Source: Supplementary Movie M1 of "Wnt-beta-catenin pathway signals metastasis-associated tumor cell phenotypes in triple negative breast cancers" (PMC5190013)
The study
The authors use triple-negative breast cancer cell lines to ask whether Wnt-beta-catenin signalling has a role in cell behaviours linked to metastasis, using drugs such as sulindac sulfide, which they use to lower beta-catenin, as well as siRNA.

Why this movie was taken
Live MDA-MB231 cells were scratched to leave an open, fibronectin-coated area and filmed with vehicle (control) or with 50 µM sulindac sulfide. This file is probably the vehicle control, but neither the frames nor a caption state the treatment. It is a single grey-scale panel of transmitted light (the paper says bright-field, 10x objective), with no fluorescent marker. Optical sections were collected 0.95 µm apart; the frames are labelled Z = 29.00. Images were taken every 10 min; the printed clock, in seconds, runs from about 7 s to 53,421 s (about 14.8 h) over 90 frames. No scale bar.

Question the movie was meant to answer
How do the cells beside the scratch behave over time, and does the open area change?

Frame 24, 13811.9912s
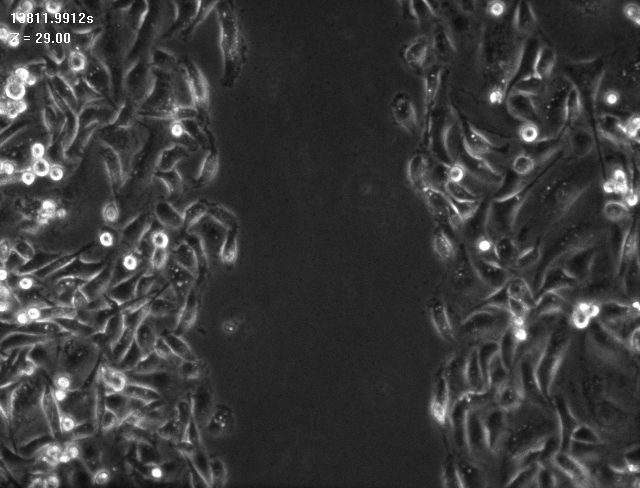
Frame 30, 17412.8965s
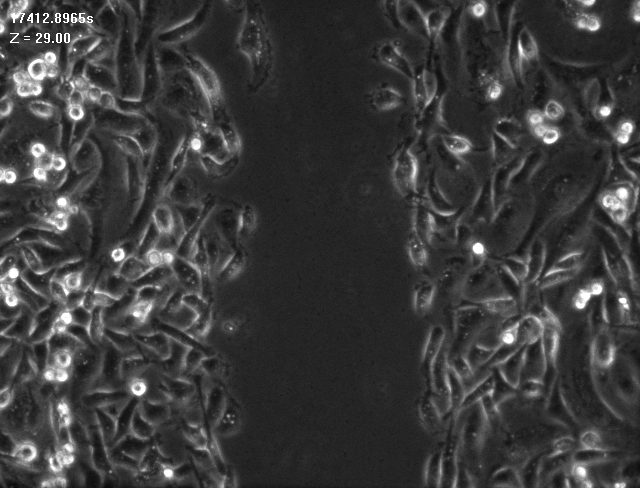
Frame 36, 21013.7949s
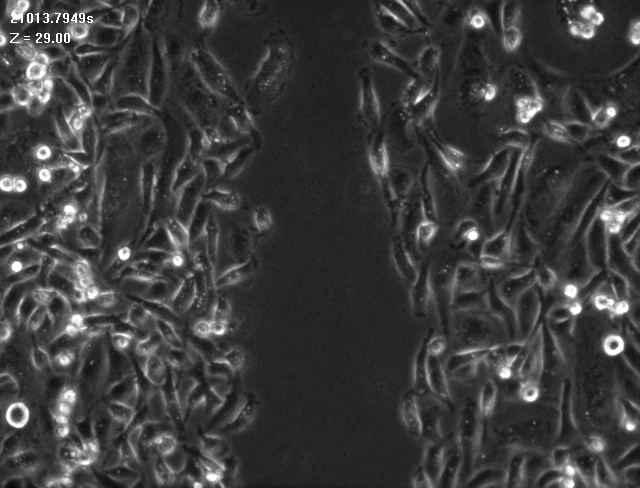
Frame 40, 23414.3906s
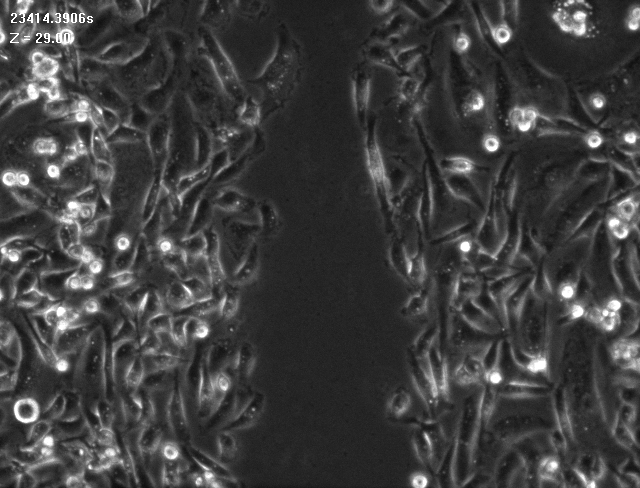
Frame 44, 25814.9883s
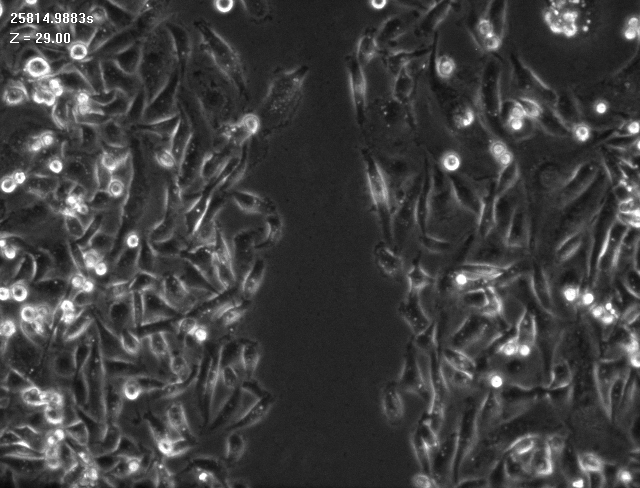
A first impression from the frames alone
The order of closure reverses: a site that led the narrowing becomes the last open pocket. Seen: a left cell breaks ahead near the top by frame 24, and the strip is narrowest there from about frame 36. Yet at frame 90 the main remaining opening lies beside that leader, just below the first bottleneck, while the lower strip that was much wider at frame 77 has closed to slits. Being ahead did not predict closing first. Inference: a large, thinly spread leader may be good at taking substrate but poor at translocating its body or handing over to followers. Contact inhibition with the opposing chain is an alternative.

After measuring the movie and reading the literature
The last "open pocket" is probably covered
In this one scratch, the part that narrowed first also met first, and the dark hole seen there at the end is probably a very thin sheet of cell and not bare ground.

Two tests the claim needs could not be done: a membrane or actin label to show what covers the patch, and replicate closing scratches. M2's gap stays open. Everything below concerns one patch and one leader in one field.

The first reader saw a granular left cell lead, the upper strip narrow first, and a dark pocket remain there at the end. The lead and the narrowing are real: at frame 44 rows 60-110 are 41 px wide against 133 px near the bottom. The opposing edges meet there at about frames 54-61, and lower bands close at frames 79-90 at two of three thresholds. At the third, loosest threshold the patch counts as open and width no longer predicts closure. So the reversal stands or falls on whether the patch is bare.

It is probably not. Cells occupied the place at frames 56-70. A dark line then moved down into bare strip, from y 155 to 206 between frames 68 and 90, with 3 backward steps of 24 over frames 66-90. Compared with bare strip at similar distance from bright cells, the patch behind the line has more texture (1.15 against 0.67 and 0.73) and keeps little of the bare-ground pattern (0.26 against 0.65 and 0.63), with texture above bare in 11 of 11 frames. I infer a thin lamella, about 80% likely.

Several results went the other way. At equal gap width the patch is no darker than bare ground, so I withdraw the darkness argument. A symmetrical forward tracker lost the line. The leader's own lamella is brighter and rougher than the patch, and the late slot also has raised texture. A reopened hole behind a thin process remains possible.

A narrow slot beside the leader does remain at frame 90, but so do similar patches lower down (by eye); no site is clearly last.

The reader's cause is untested. By eye the leader's nucleus moves from about (238,55) to (312,220), so its body does move; it stops crossing around contact and slides along the gap. That is one cell.

The paper's passages, Figure 2 and supplement pages 2, 3 and 6 report speed, distance, mean width and movie captions, not local order. That late, fully spread edges are misread is already described (PMC7991799), and protruding epithelial edges are known to slow (PMC4510701). I find nothing new left here.

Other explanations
1) A bare hole reopened or left behind a thin process swept down the gap (about 15%). For: grey level like bare strip; at frames 79-81 the boundary looks like a thin process joining dark arms. Against: loss of background pattern and raised texture in 11 of 11 frames. 2) Out-of-focus debris or halo texture over bare ground (about 5%). For: one Z plane, floating round cells nearby. Against: bare strip at similar distance from bright cells lacks it. 3) Separate question, leader spreads but cannot move its body (about 5%): by eye its nucleus moves about 180 px in 11 h (1 of 1 cell). 4) Contact with the opposing chain stops the leader's crossing: fits its turn at about frames 52-60 in 1 cell; untested.

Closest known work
PMC7991799 (opened, passages): late scratch images are misread when edge cells are fully spread and the margin is dim; lower thresholds are advised for thin lamellae. Same: threshold and thin lamella confuse the late gap boundary. Differs: method paper, no history of one site. PMC4510701 (opened, passages): in epithelial gaps protruding edges advance more slowly and may halt until neighbours catch up. Similar to 'ahead does not mean first'; differs in cohesive cells and designed gaps. PMC10514857 (opened): scratch variability, nothing on this in the passages returned. Left as new: nothing beyond one example.

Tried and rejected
Darkness behind the edge as proof of cover: withdrawn after matched-width control. Symmetric forward tracker: lost the line. Texture without matching: too weak. Leader lamella as positive control: not comparable. M2 mask in a check failed (width 0) and was replaced by a smoothed measure that recovers its visible gap. First script failed on import.

